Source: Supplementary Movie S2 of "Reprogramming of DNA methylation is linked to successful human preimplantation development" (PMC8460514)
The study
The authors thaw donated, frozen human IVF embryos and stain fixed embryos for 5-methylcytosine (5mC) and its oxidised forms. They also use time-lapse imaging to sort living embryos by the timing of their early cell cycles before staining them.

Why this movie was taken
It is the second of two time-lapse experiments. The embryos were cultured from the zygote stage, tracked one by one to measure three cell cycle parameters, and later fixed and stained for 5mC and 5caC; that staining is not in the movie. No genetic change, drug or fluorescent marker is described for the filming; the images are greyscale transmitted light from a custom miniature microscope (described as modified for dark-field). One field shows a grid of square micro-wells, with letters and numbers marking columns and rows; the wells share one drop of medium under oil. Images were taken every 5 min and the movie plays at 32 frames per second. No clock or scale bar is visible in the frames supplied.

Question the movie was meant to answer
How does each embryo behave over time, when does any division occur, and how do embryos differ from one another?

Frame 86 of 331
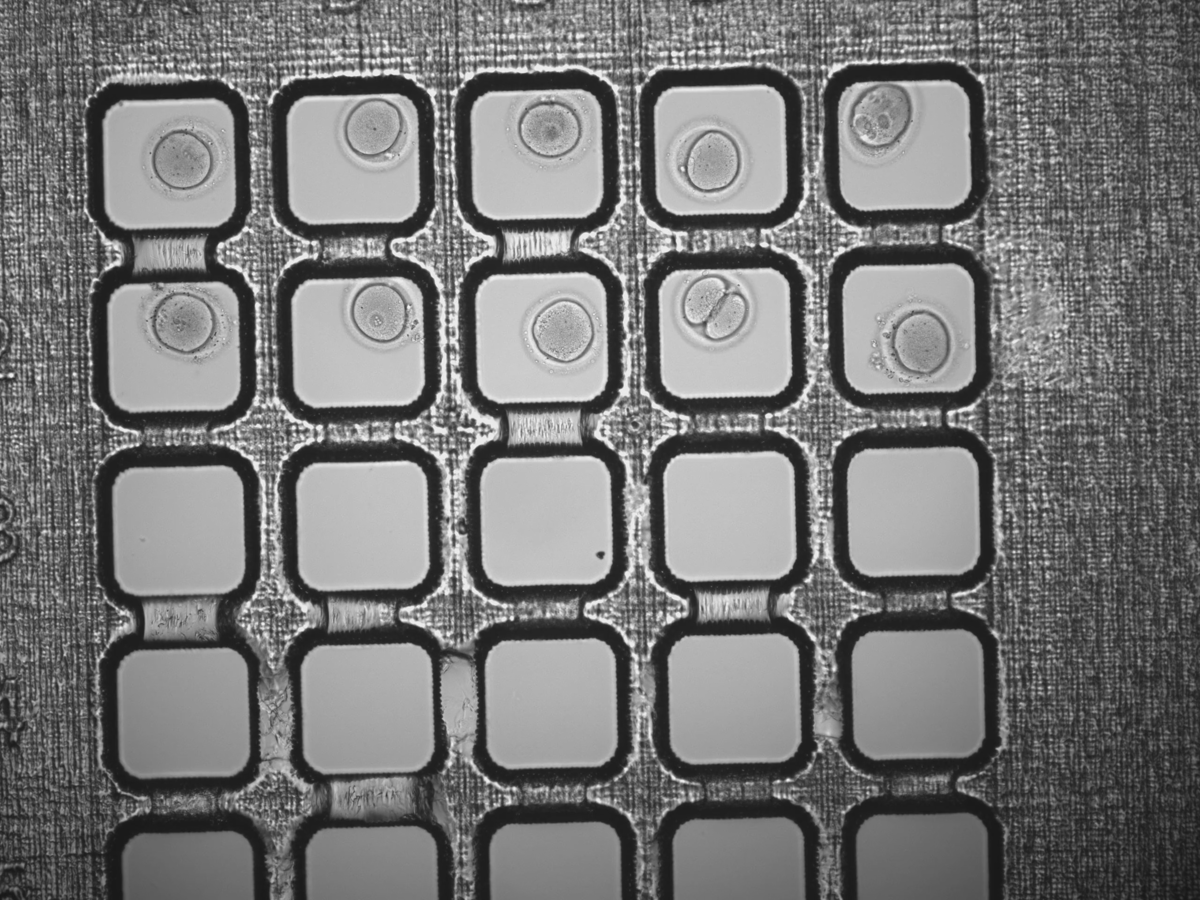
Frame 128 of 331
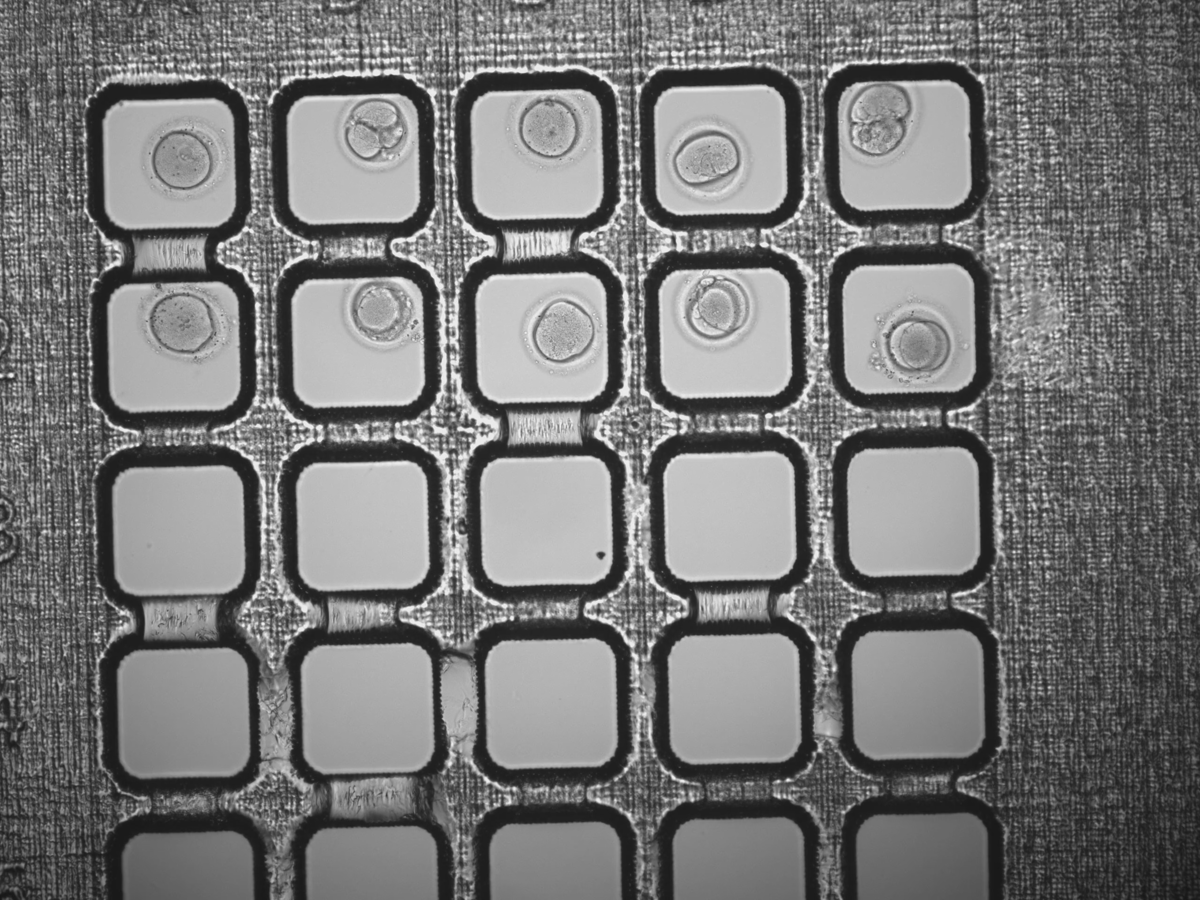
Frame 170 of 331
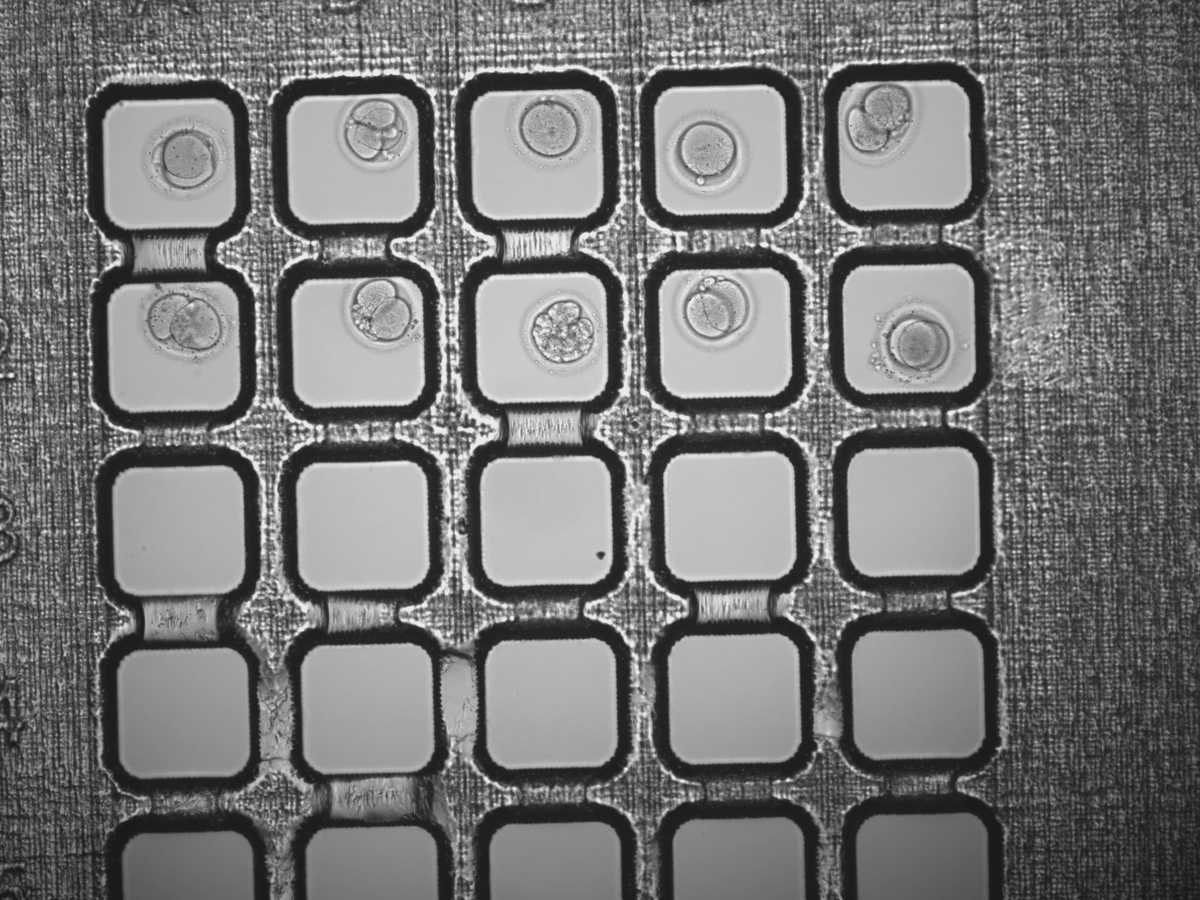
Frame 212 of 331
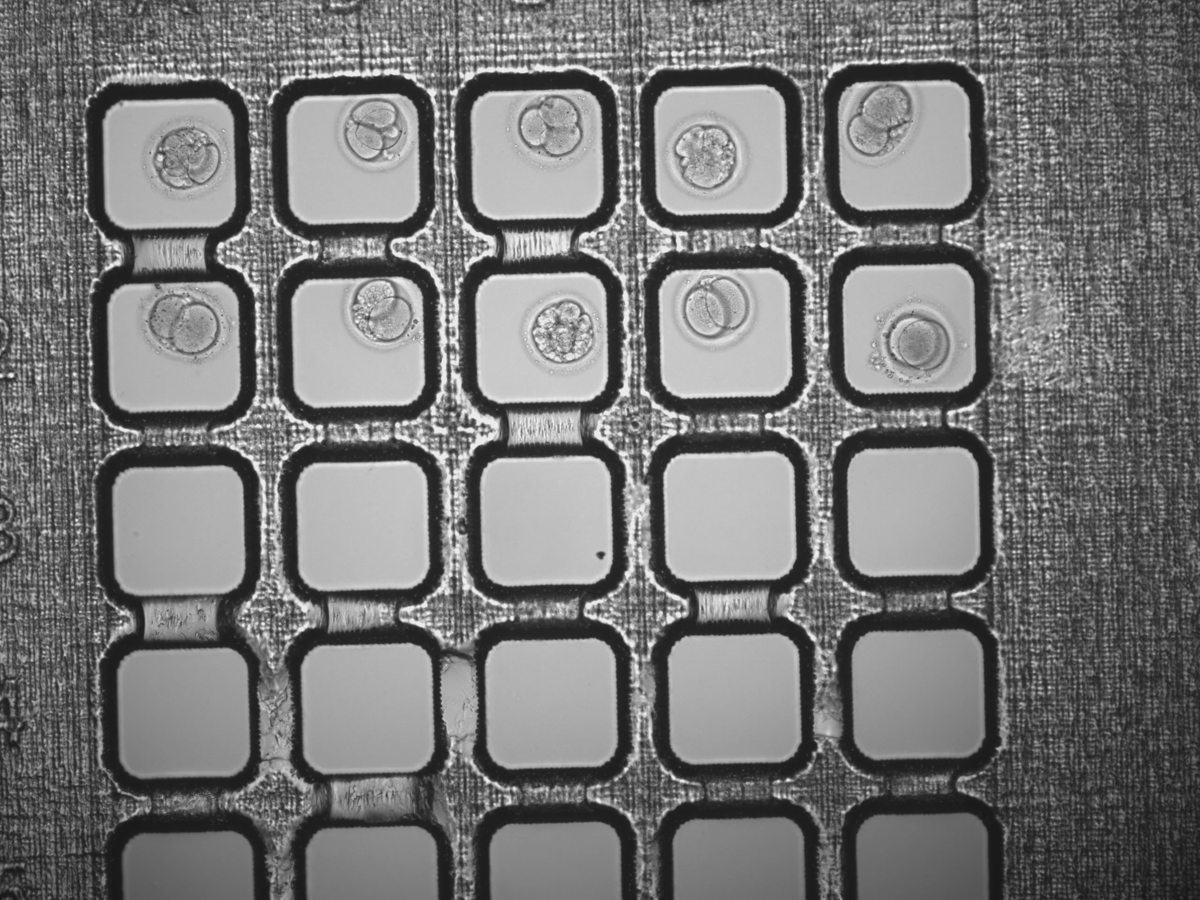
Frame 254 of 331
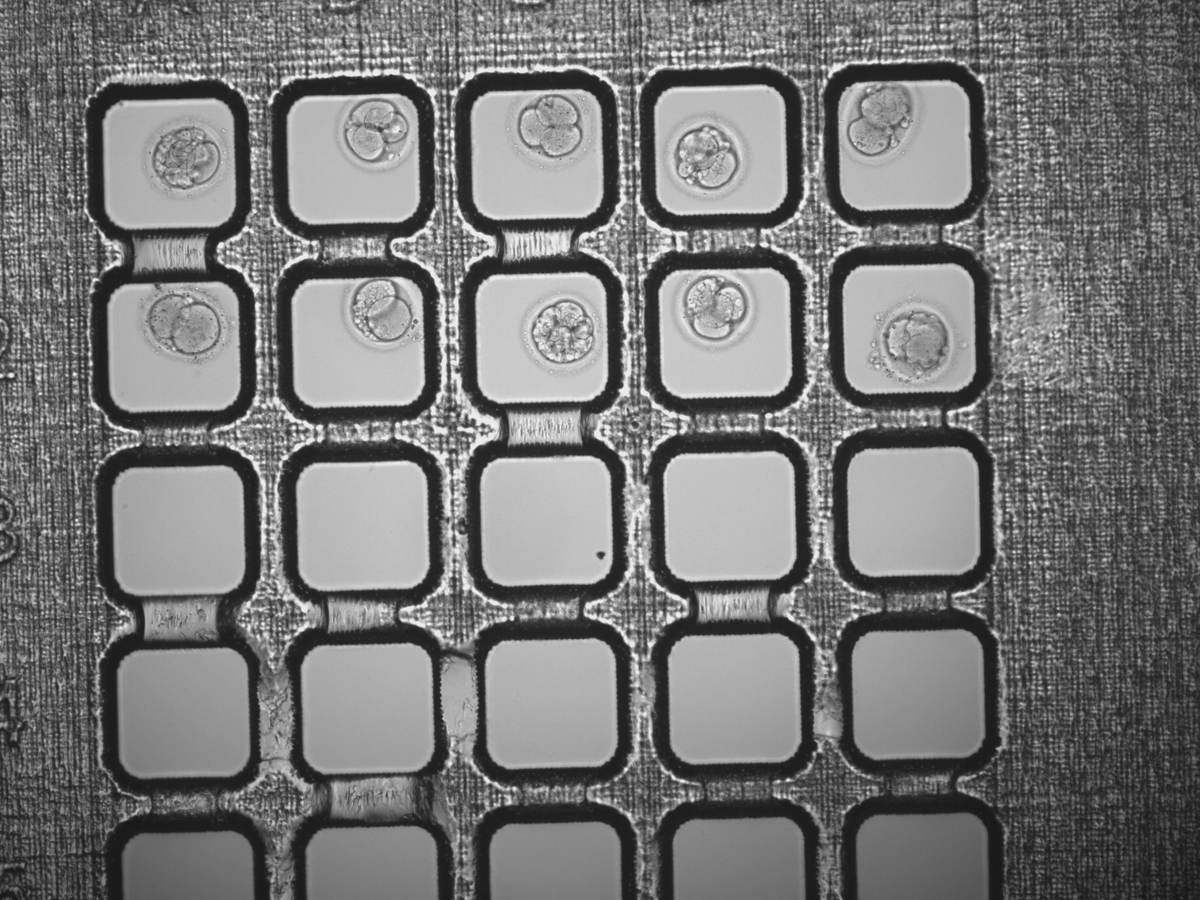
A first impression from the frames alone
Two zygotes start first cleavage by drawing into a round core inside a rim of small compartments. Seen: at frames 128-133 the second-row zygote is a smooth round core surrounded by vesicle-like compartments, with no single furrow. By frame 142 it has two main blastomeres plus fragments. The first top-row zygote passes through a similar core-and-rim state near frame 170, but ends much more fragmented. Known: cleavage normally uses one equatorial actomyosin ring. Inference: the whole cortex may contract or bleb before the ring dominates, and recovery may depend on whether one furrow wins. The same start with two outcomes makes this more than generic fragmentation. A core lying above out-of-focus blebs could look similar.

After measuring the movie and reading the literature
First-cleavage core-in-rim is probably a tilted two-cell view
Two human one-cell embryos do look for a short time like a ball inside a rim at first division, but clean two-cell embryos lying one cell above the other give a disc of similar size, so the best reading is an ordinary division seen from its end, with the well-known shedding of fragments added.

No test available here can show the furrow in 3D or place the rim before or after anaphase: the movie has one focal plane and no marker. What follows is a comparison of shapes and timing.

The core-and-rim appearance is clear in one of the two named embryos, B2, and looser in A1. B2 loses its visible pronucleus between frames 96 and 98, stays smooth to 124, and at 126 shows a bright-edged disc inside a largely smooth rim that bubbles over the next frames. The disc is 24 px in radius at 125 and 19-21 px in all eight frames 126-133, while sliding off centre. By 136-138 it has resolved into two blastomeres, one furrow and one patch of fragments. A1 has a dented cortex from about 141, a disc and crescent at 169-171, then facets, pinch points and widespread blebs.

The main control is in the same dish. D2 divides with a plain side-on furrow, then turns until one cell lies above the other; its disc measures 20-21 px with a complete edge at 140-200. E2, with no obvious fragments, gives 23 px with a complete edge at 118-180. So both two-cell embryos in this orientation give a steady disc like B2's. In Movie S1, one of 17 embryos, D1, shows a disc of 19-21 px at 155-158 and then tilts to reveal its furrow. Timing fits too: 27-31 frames from pronuclear loss to rim or furrow in all four embryos scored (B2, A1, D2, E2).

Several results go against a simple view. No bleb-free embryo has B2's vesicular rim. E2's disc is larger, and during its own cleavage its edge is incomplete. A2 and A3 overlap by eye but could not be fitted as discs. B2 takes at least ten frames to resolve, E2 one or two. A1's earlier dents and its facets are not explained by tilt, and a multipolar or failed furrow remains possible.

Blebs at a side-on furrow are seen directly in B1 and E1. That B2's blebs have the same origin is inferred; the molecular cause is untested.

The source paper does not describe or plot any of this; Fig. 4 and Supplementary Fig. 3 show later stages only. Fragmentation first appearing at the first division, and cytokinesis lasting from 15 min to 2.9 h, are already published, as is the link between abnormal cytokinesis and blebs.

Verdict: appearance partly confirmed, interpretation not supported, biology already known.

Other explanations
1. Whole-cortex contraction or blebbing before a ring dominates: about 7% for B2, 15% for A1. For: B2's rim is vesicular all round; A1, C2 and D1 of S2 bleb widely; A1's cortex is dented beforehand. Against: B2's rim is largely smooth at 126 and bubbles later; timing matches furrowing; D2 and E2 reproduce the disc without it. Deciding test (3D actin, RhoA and chromatin) cannot be run on this movie.
2. Multipolar or failed first cytokinesis in A1: about 25-35%, alone or with tilt. For: facets and two pinch points at 173-176; one lobe plus fragmented mass at 190. Against: Table S3 gives A1 a four-cell signal value and calls it 'abnormal'; no chromatin channel to decide.
3. Contractile ring seen end-on and stalled half closed in B2: about 15%, compatible with ordinary tilt. For: fast step from 24 to 20 px, then no change. Against: finished blastomeres in D2 and E2 also hold a constant disc, so stalling is not needed.
4. Fragments already present: rejected for B2; the edge is clean to 124 apart from a few bright bodies on the right.
5. Splice or focus jump: rejected, no frame jump over 112-188.

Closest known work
Nearest: PMC4506544 (opened; human zygotes, 5 min frames). 68.8% of 64 fragmenting embryos first fragment at the first division; first cytokinesis median 20 min, range 15 min to 2.9 h; pronuclear loss to first cytokinesis median 2.7 h. Same: onset of fragmentation, timing, variable duration. Left over: only the core-in-rim picture, not described in the passages read and explained here mainly as a viewing angle.

PMC8836137 (opened; review): abnormal cytokinesis and spindle-cortex disturbance linked to blebs and fragments; cytokinesis inhibitors prevented both cytokinesis and fragments. Same link, no such view described in passages read.

PMC11199590 (opened): live first mitosis in human zygotes, bipolar and multipolar, relevant to A1; no rim described in passages read.

PMC11989818 (opened): pronuclear breakdown to first cleavage 2.57 h or 3.07 h by group; its ruffling is of the polar body.

PMC10875028 (opened): fragmentation and micronuclei, review.

PMC6077517 (opened): heavily fragmented embryo that kept dividing to a live birth.

PMC3535341 and PMC6396419 could not be opened.

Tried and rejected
First B2 and A1 crops were misplaced and redone. Local-texture core area missed the true edge and failed on C2, so its shrinkage over 126-134 in B2, which would favour a closing ring, was not relied on; the circle fit instead gives a constant radius. Circle fits failed on A2, traced one lobe in A3, and were poor for S1 D1's outline. My first claim that E2 and A2 match B2 during cleavage was too strong; measured, only E2 (later) and D2 give a full disc. Frame-difference traces located division times. Fragments already present and splicing were tested and rejected. Ten searches showed no title or abstract naming this as a cleavage type; weak evidence, as only open papers are searchable.

